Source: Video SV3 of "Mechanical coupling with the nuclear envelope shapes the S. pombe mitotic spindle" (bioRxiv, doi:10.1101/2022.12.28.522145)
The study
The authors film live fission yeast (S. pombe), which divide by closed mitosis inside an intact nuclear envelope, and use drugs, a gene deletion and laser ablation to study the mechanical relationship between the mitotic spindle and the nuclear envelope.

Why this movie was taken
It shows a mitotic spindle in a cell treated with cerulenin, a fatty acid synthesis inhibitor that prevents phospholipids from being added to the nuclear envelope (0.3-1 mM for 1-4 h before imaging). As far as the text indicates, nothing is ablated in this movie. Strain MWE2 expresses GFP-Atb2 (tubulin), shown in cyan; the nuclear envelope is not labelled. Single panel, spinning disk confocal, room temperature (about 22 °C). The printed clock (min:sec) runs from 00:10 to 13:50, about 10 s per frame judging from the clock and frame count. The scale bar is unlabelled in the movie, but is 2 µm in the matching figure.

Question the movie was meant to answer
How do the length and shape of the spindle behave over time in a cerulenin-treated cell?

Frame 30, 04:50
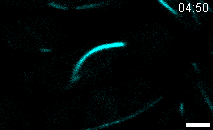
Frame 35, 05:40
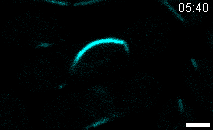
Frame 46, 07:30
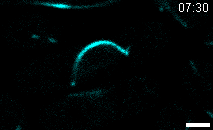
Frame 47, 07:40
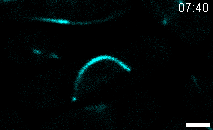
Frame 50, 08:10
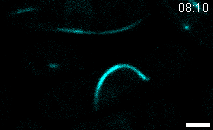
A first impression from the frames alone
Loss of the bright stretch roughly equals the length gained, as if sliding used up overlap without plus-end growth. Seen, by rough estimate: the bright stretch falls from about 3.3 µm at 04:50 to about 1.7 µm at 09:40, while traced length rises from about 5.8 to about 7.4 µm. Both changes are near 1.6 µm. Established: pure antiparallel sliding trades overlap for length one to one, whereas plus-end growth normally maintains the overlap. Inference: midzone growth may have been nearly off in this nucleus, so the spindle slid towards its own breakage. Brightness only stands in for overlap, and tilt and bleaching affect both numbers.

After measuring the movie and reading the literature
Shrinking bright spindle stretch does not prove pure sliding
In this one drug-treated yeast cell the bright part of the bending spindle ends shorter as the spindle lengthens, but the near-equal amounts depend on the frames and brightness cut-off chosen and the two do not change together from frame to frame, so they are no evidence that microtubule growth had stopped.

An anaphase spindle lengthens because motors slide antiparallel microtubules apart, because microtubules grow at their plus ends, or both. With sliding alone, every micrometre gained is a micrometre of overlap lost. The first reader saw a bright middle stretch shrink about as much as the buckled spindle grew and proposed that growth was nearly off. The decisive tests, a labelled overlap, bleach marks or 3D stacks, cannot be run on this one-colour movie of one cell.

The measurements are partly right. Traced length goes from 5.75 to 7.34 µm, and the bright stretch ends shorter in five of five definitions, by 1.1 to 2.4 µm. The equality is not robust. Across 16 start and end pairs one definition gives loss-to-gain ratios from -0.1 to 1.9; two medians do lie near one, and one shows no loss. Frame to frame, stretch and length are unrelated (22 intervals, rank correlation -0.01); in 9 of 22 the stretch jumps by more than half a micrometre while length hardly moves.

Brightness is a poor ruler here. Earlier in the movie the stretch fell from 4.7 to about 2.0 µm and recovered to 4.1 µm while length went only from 5.3 to 5.8 µm, with one 1.75 µm drop in 10 s. In SV4, a curved spindle of constant length went from 2.4 to 6.3 µm bright in 7 s as one arm brightened. Pixels are clipped, more early than late, and at frame 30 the bright part reaches the right pole.

Focus is the natural cause, but it is inferred. A width test went against it: dim arms were wider than the middle in 0 of 20 frames, though clipping widens the middle. Together with the late central peak, this leaves room for a real midzone change. That change need not be sliding: in the last 30 s the stretch halves by one definition without elongation, then the right arm splits and the spindle breaks. This is one event, and another definition bounces.

The source paper plots length and curvature, not overlap. The nearest paper opened, PMC9018073, found that cerulenin at a lower dose left growth speed undiminished and spindles stable. PMC12871194, from the same laboratory, reports less midzone tubulin and more Ase1.

Verdict: a shorter bright stretch is confirmed between these endpoints; the one-to-one trade and the halt of growth are not supported. Nothing new is established, and the finding claims no more than this one spindle.

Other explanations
1. Pure sliding, growth nearly off (the reader's), about 8%. For: endpoint values, 4 of 5 negative slopes, two median ratios near 1. Against: no frame-to-frame relation (22 pairs), sum not constant, and growth speed stays high in cerulenin cells of another study (PMC9018073). The long fragment left after breakage reads 4.6 µm (frame 64) and 5.5 µm (frame 84), fluctuating; growth is possible, refocus or resliding not excluded.
2. Real midzone narrowing by a mix of sliding and microtubule loss, not one-to-one, about 30% as a contributor alongside the artefact. For: central peak late, arms not broadened. Against: the stretch jumps both ways.
3. Microtubule loss or fraying just before failure, about 12%. For: stretch halves in frames 57-60 without elongation; right arm splits at frame 61. Against: 1 event; the step fit bounces (3.04, 2.29, 2.88, 1.75 µm).
4. Bleaching alone. For: dim-pixel mean 3.72 to 2.51. Against: cannot make the stretch recover.
5. Break by running out of overlap. Against: failure begins as splitting of the right arm, and the severed 4.6 µm fragment has a >50% stretch of 3.6-4.0 µm in frames 64-68. For: the >70% stretch is only 1.38 µm at frame 64. Not settled.
(Shares overlap; 2 and 3 may coexist with the artefact.)

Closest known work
Nearest: PMC9018073 (Lera-Ramirez 2022; opened in passages). S. pombe anaphase B midzone length is constant because rescues occur at midzone edges; with 10 µM cerulenin (23 cells) growth speed does not drop, and spindle stability and organisation are not compromised. Same: cerulenin and the sliding/growth balance. Differs: much lower dose, and growth measured directly with Alp7/Sid4 markers. It also shows ase1-deletion spindles collapsing by overlap loss.
PMC12871194 (same lab, 2026 preprint; opened): cerulenin lowers midzone GFP-Atb2, raises Ase1 about 1.5-fold and Klp5 about 2-fold, and shortens breakdown length. Same drug and label; no overlap length against elongation in the parts read.
PMC8205488 (opened in passages): Klp9 regulates sliding and growth together; differs: no cerulenin passage returned.
PMC6517423: abstract in search only.
Left as new: nothing established.

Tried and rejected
Automatic end-finding: thresholds 30/45/60 differed by up to about 1.4 µm in frames 30-60 and followed astral microtubules, so poles were hand-picked. Five definitions and subsets without faded frames 34-38 gave no stable one-to-one trade. Width as a focus test came out against defocus, though clipping weakens it. Bleaching alone rejected. An earlier argument that length rose 1.0 µm with no loss in frames 30-42 was dropped, because the fading left pole makes length uncertain there. Clipping cannot be undone.

